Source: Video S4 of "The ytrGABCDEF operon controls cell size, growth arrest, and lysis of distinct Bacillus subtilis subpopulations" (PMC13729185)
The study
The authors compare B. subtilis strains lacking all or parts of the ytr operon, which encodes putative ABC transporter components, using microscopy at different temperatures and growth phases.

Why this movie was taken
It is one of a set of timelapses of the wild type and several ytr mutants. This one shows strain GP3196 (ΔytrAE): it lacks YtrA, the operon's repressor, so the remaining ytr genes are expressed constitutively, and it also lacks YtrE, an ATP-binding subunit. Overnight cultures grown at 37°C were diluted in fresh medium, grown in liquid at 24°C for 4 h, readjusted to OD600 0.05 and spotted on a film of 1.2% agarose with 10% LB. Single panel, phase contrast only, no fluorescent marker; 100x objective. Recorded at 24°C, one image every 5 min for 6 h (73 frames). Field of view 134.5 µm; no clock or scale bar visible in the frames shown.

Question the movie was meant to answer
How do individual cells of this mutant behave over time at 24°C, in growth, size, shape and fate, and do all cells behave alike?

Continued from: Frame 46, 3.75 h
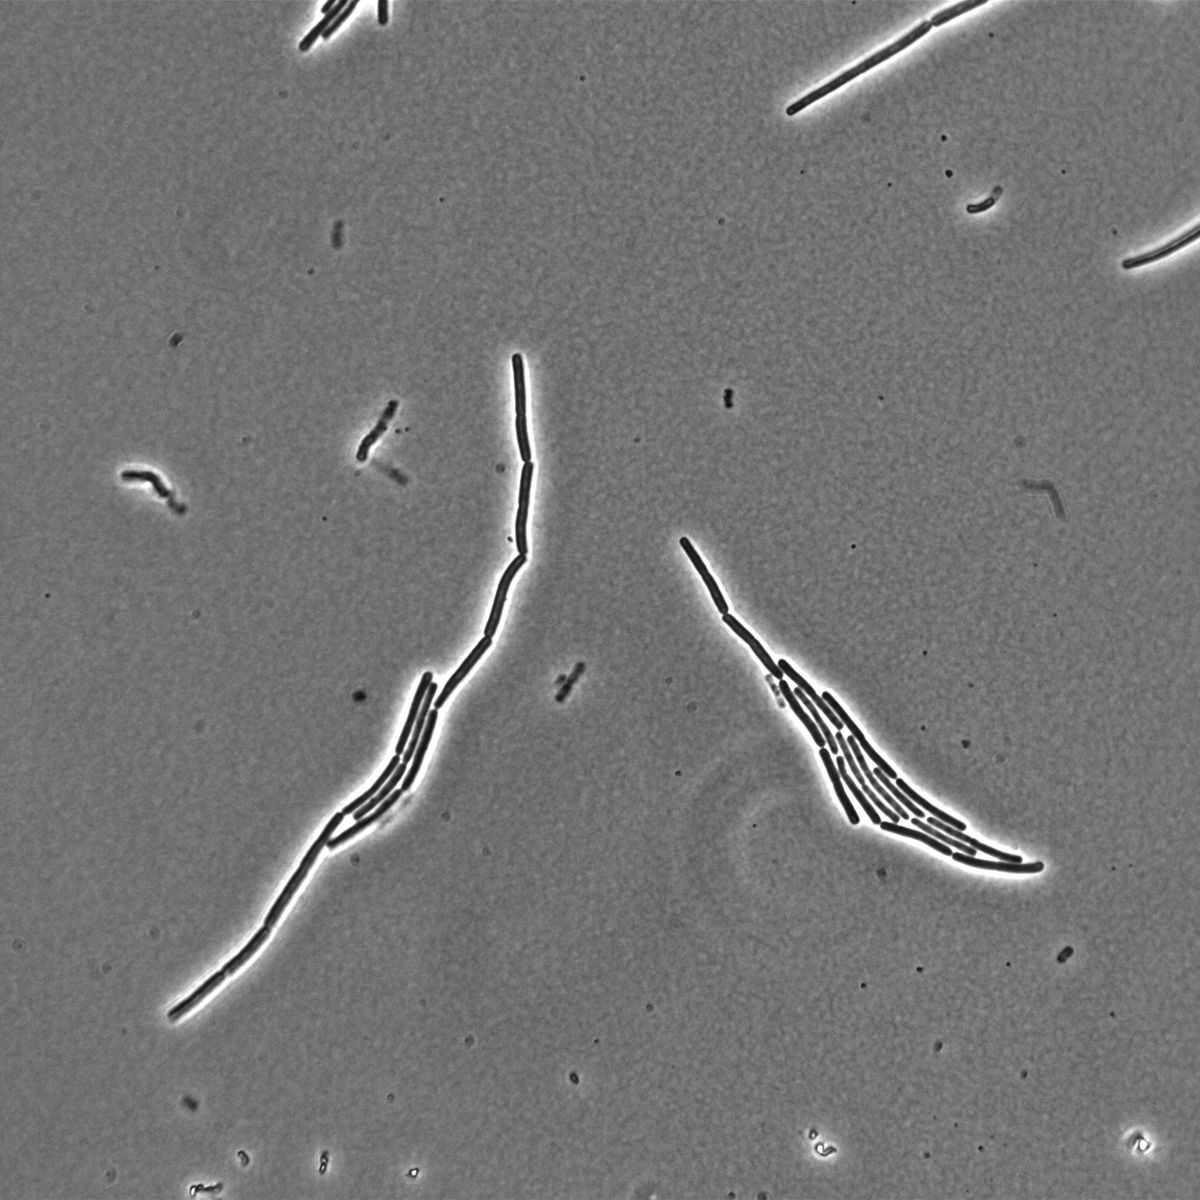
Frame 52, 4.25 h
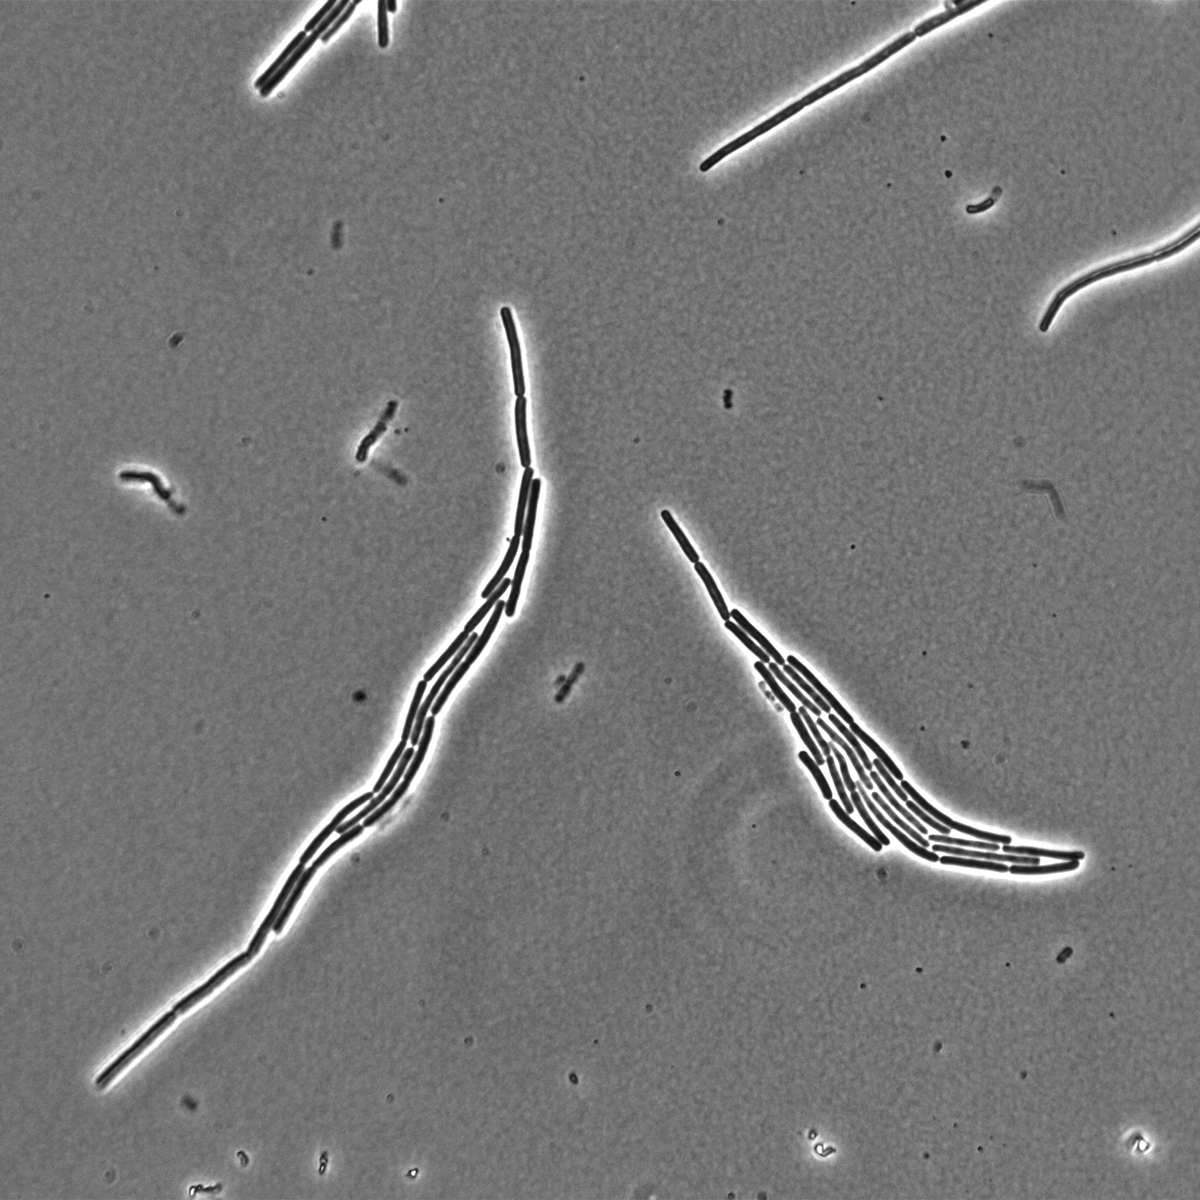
Division now keeps pace with growth in both main lineages, and cell separation lets the extra length be stored side by side. The left-hand lineage grows from about 130 to 190 µm, still doubling in a little over 50 min, yet its outer ends advance only about 5 and 11 µm. The kinked joint in its upper arm gives way by 3.92 h, and the freed cells slide past each other to overlap by about 13 µm; another joint opens just below by 4.25 h. Bending strain on a septal wall already thinned by autolysins probably caused these breaks. The right-hand bundle also lengthens and thickens.

The cell entering from above extends from about 19 to 28 µm with at most faint notches, so its septation probably lags elongation. Another from the right edge curves smoothly as it pushes in, which suggests a flexible, unbroken wall along the arc.

No growing cell visibly lyses. The pinched cell stays arrested, while the dark half of the bent body keeps lengthening, to a little over 6 µm, far more slowly than the main lineages. Growth is therefore graded rather than simply on or off.

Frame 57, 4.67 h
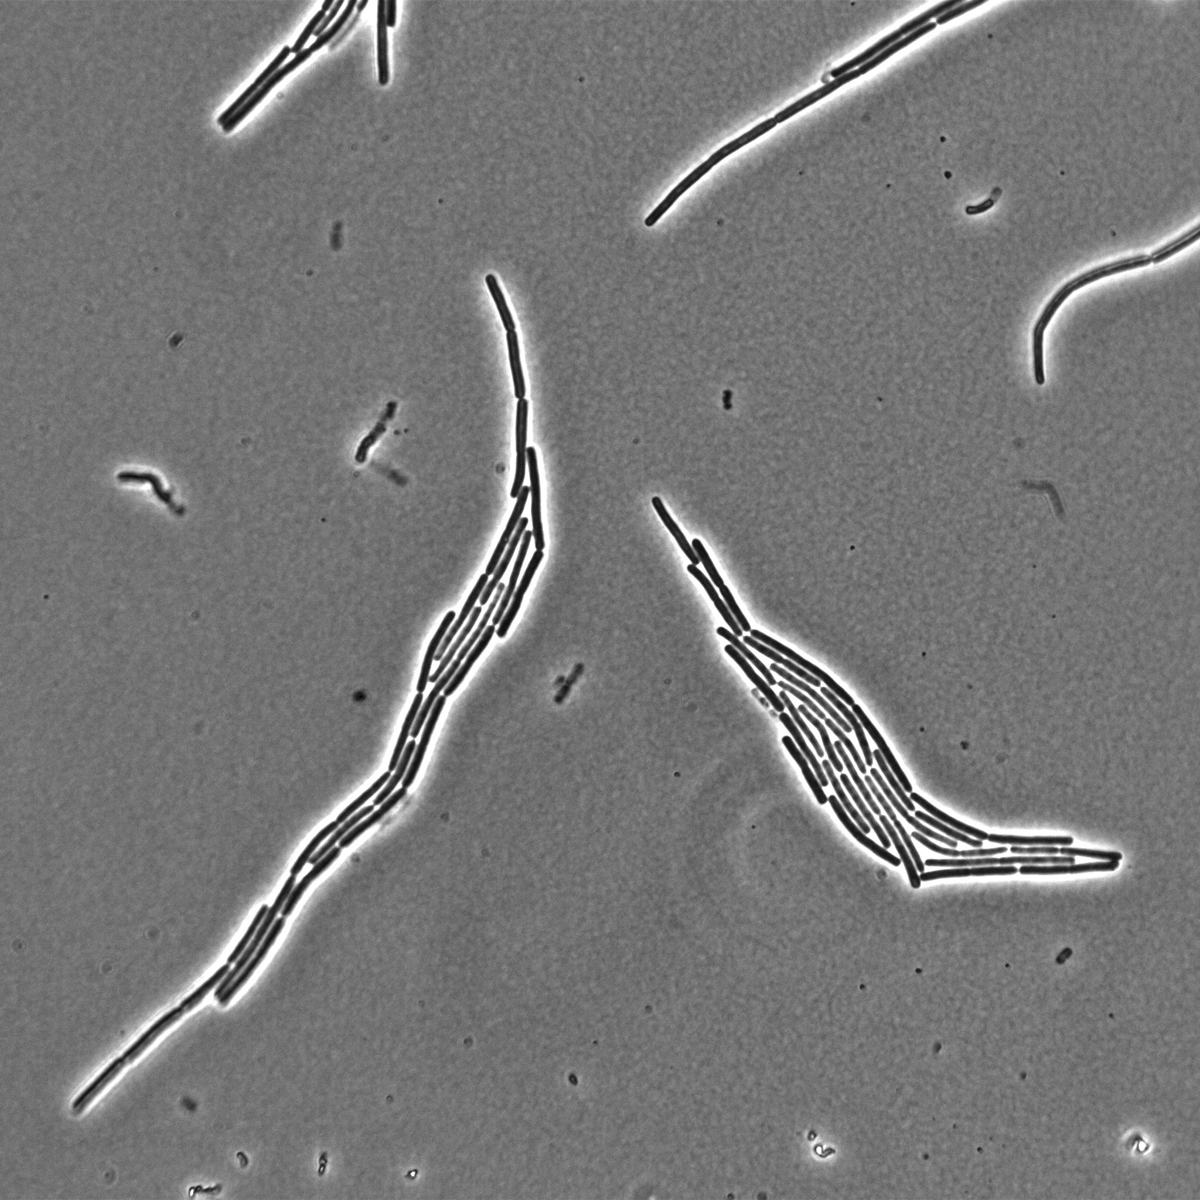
Growth still converts chains into stacked bundles because septal joints keep failing where the chains bend. In the left-hand lineage, the lower joint gives way by about 4.42 h and the freed cells slide into parallel files. Near the top, cells slip about 5 µm past each other by 4.67 h, while each outer end advances only about 4 µm. In the right-hand bundle, an outer joint opens at the bend by 4.42 h, leaving a pole jutting outward as the middle widens. Drag and crowding probably load the septal walls that autolysins have thinned. The paler inner cells keep rod outlines, so halo overlap explains them better than lysis.

The long cell from above shows a clear joint near its middle by 4.42 h, when it is about 32 µm long; by 4.67 h its parts measure about 18 and 20 µm, and the rear one shows a further joint. Its division was therefore delayed rather than blocked. The file sliding along it carries a pale remnant on its leading pole, perhaps of a lysed cell. The cell from the right edge curves more sharply without breaking or bulging.

The pinched cell remains arrested, but the dark half of the bent body reaches about 7 µm, still growing slowly past its pale partner.

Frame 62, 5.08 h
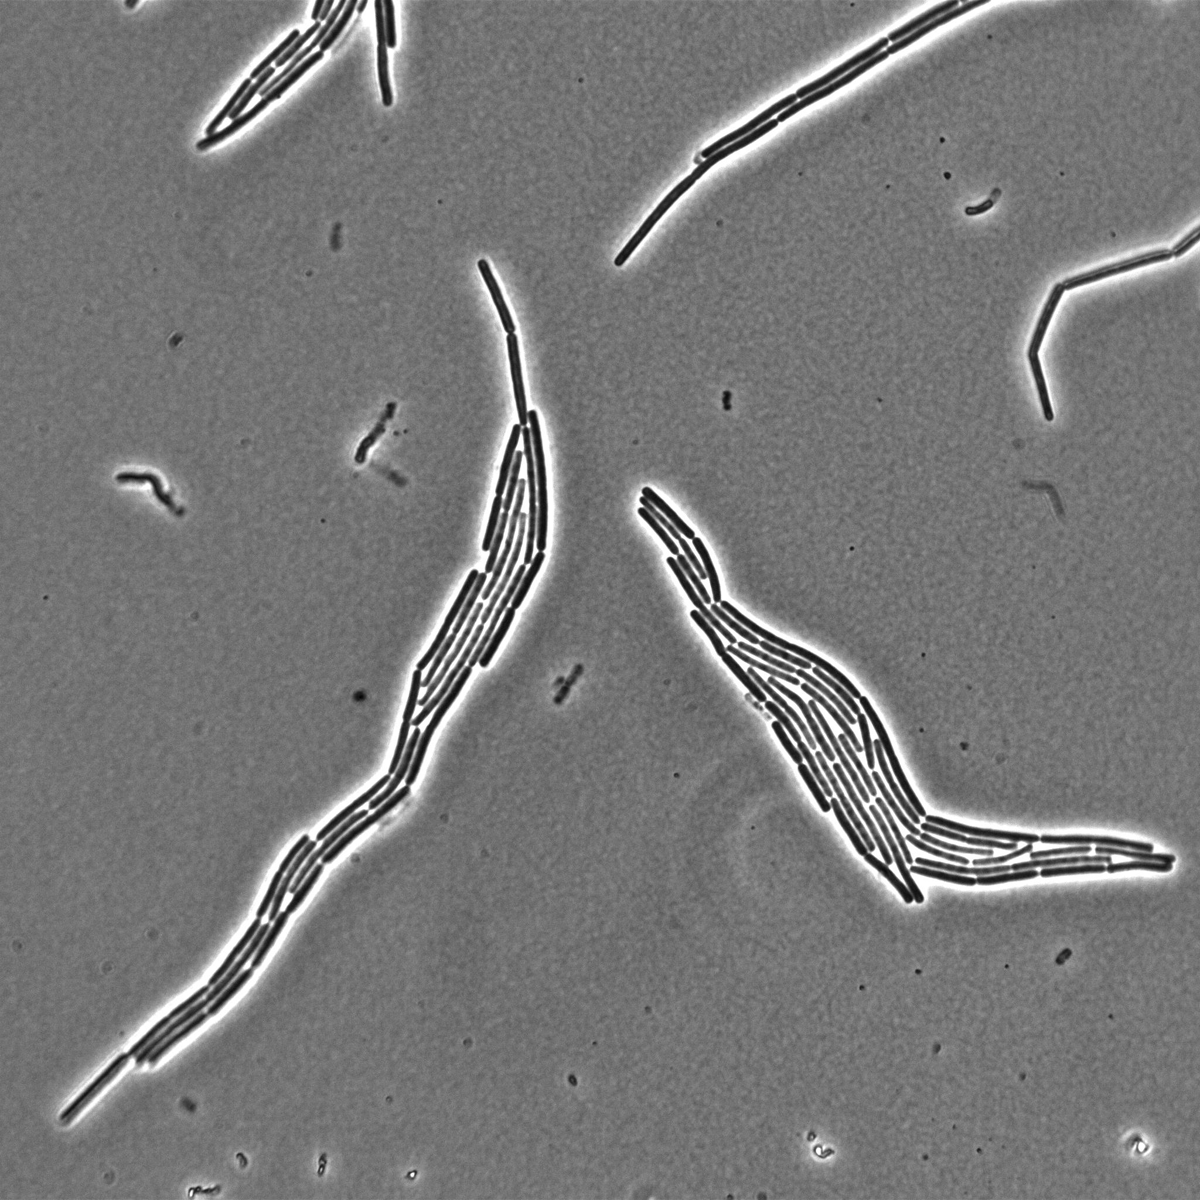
Septation and septal-wall splitting now decide how growth strain is released. The curved cell entering from the right edge turns angular by about 4.92 h, with straight segments of about 7, 8 and 13 µm meeting at two corners. Septa had probably formed within the smooth arc. As autolysins thinned them, bending concentrated at these weak joints and the segments sprang straight, as an elastic wall would. My description of this as one unbroken wall therefore no longer holds.

In the left-hand lineage, the overlap in the upper arm grows from about 5 to 15 µm, and files near the lower end slide about 11 µm along the end cell, while both outer tips advance only about 2 µm. In the right-hand bundle, sliding cells draw level with the leading cell by about 5.00 h, blunting its upper tip; its opposite end pushes out about 6 µm. No growing cell visibly lyses. The pinched cell remains arrested, while the dark half of the bent body lengthens from about 7 to nearly 8 µm.

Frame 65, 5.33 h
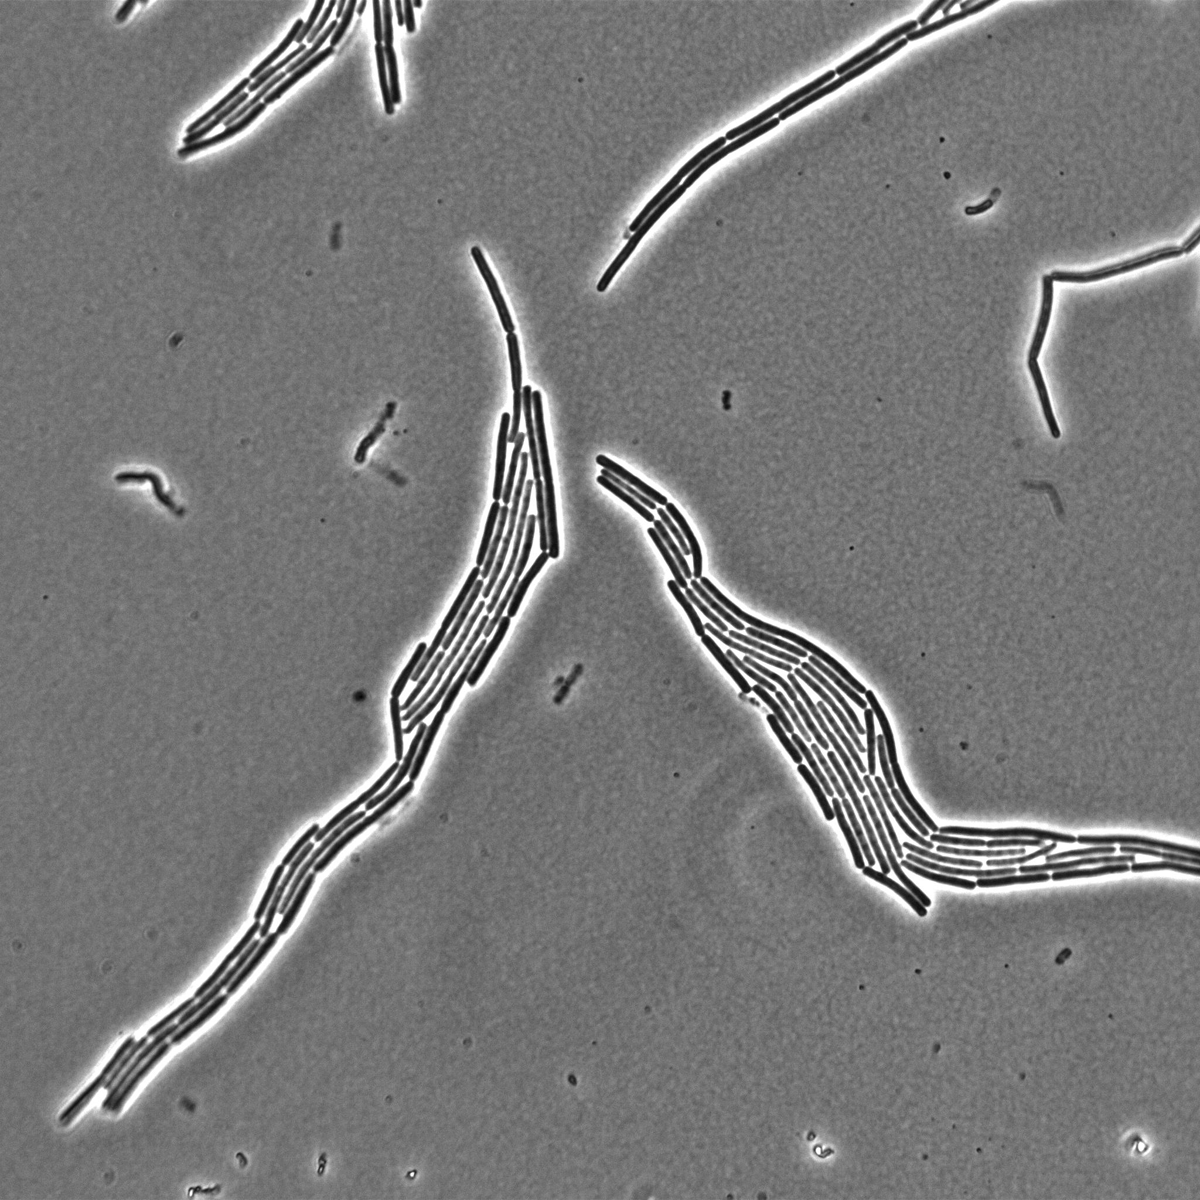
Elongation keeps loading septal walls, and whether each joint hinges or splits decides where the new length goes. The chain from the right edge shows both growth and hinging: its three segments extend from about 7, 8 and 13 µm to 9, 9 and 15 µm, implying doubling in roughly an hour. Its corner sharpens from about 50° to 70° without parting, so some septal wall probably still acts as a flexible hinge.

In the left-hand lineage, joints on both edges give way by 5.17 h. The cells above one straighten and overshoot it, as stiff walls would when bending stress is released. At the lower end, files slide about 6 µm along the end cell, whose tip barely moves. In the pair of files from above, the trailing file slides about 12 µm while the leader advances 3-4 µm. By contrast, the right-hand bundle pushes its upper tip out about 6 µm and its other end beyond view.

No growing cell visibly lyses. The pinched cell stays arrested, and the dark half of the bent body creeps on to about 8 µm, its bend deepening as it pushes against its anchored remnant.

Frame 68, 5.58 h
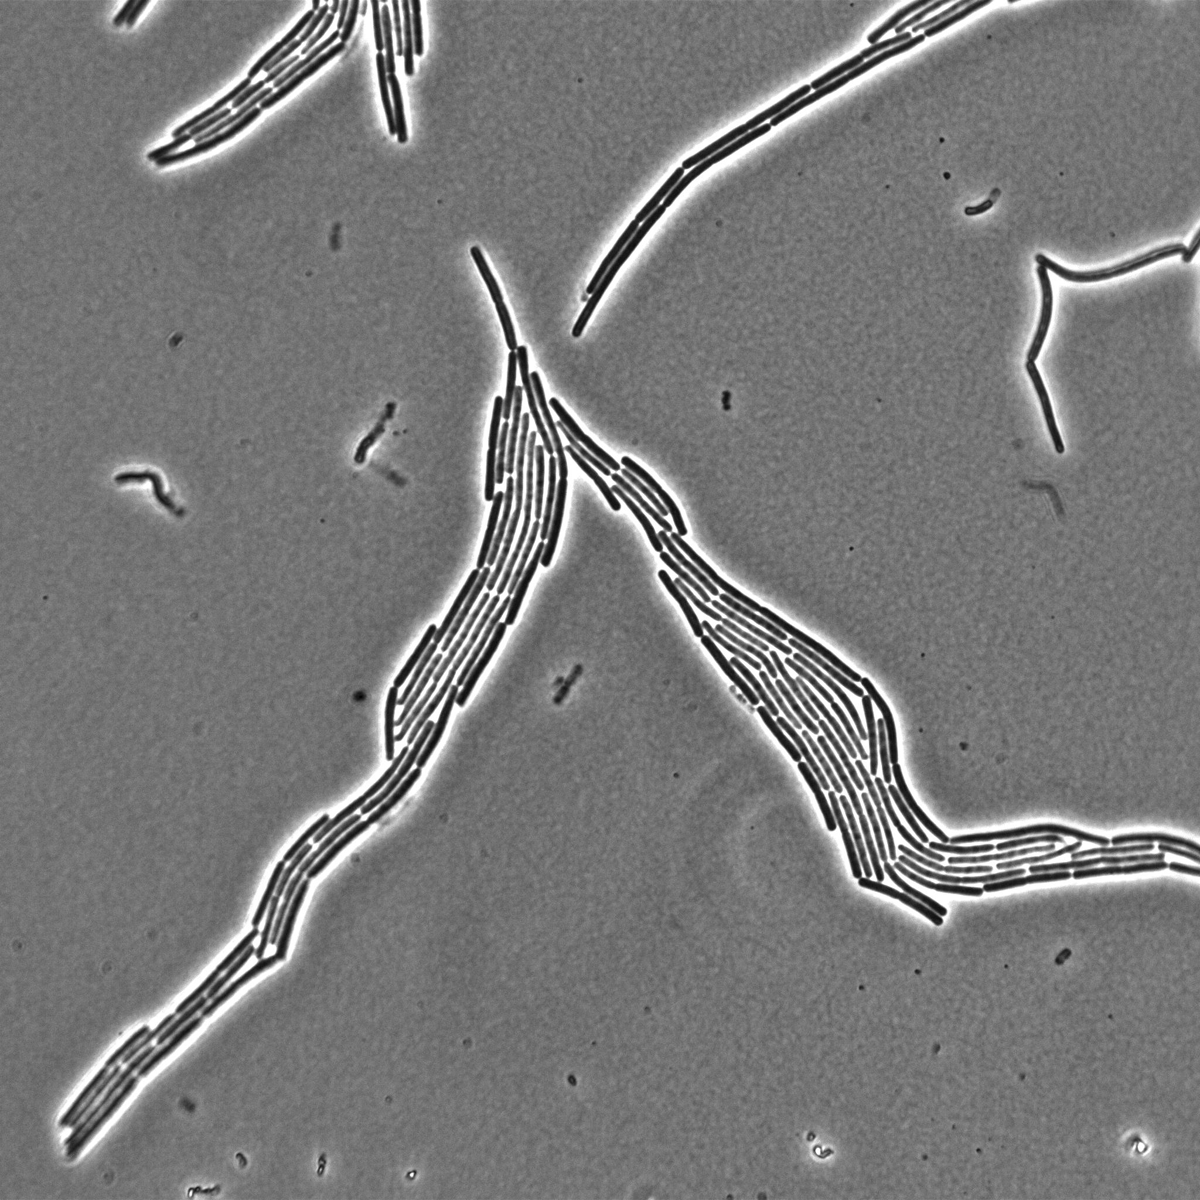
Growth has now pushed the two main lineages into each other, so each mechanically loads the other. The right-hand bundle's upper arm reaches the left-hand cells by about 5.50 h. Its leading cells then turn along that flank, and by 5.58 h an outer joint at the arm's bend has opened, leaving a free pole as the arm straightens. Contact probably raised compression on septal walls already thinned by autolysins, though this joint was bent beforehand. The touching cells stay dark and rod-shaped.

In the left-hand lineage, the corner between two outer files gives way by 5.50 h. At the lower end, trailing files slide about 7 µm and pass slightly beyond the former leader, whose tip stays almost still; a joint farther up kinks sharply.

The right-edge chain keeps elongating, its end segment now about 10.5 µm. Its long segment bows, and by 5.50-5.58 h two rounded poles are sliding past each other at the corner, so the hinge has parted after roughly half an hour of bending. The pinched cell remains arrested; the bent body's dark half still lengthens slowly.

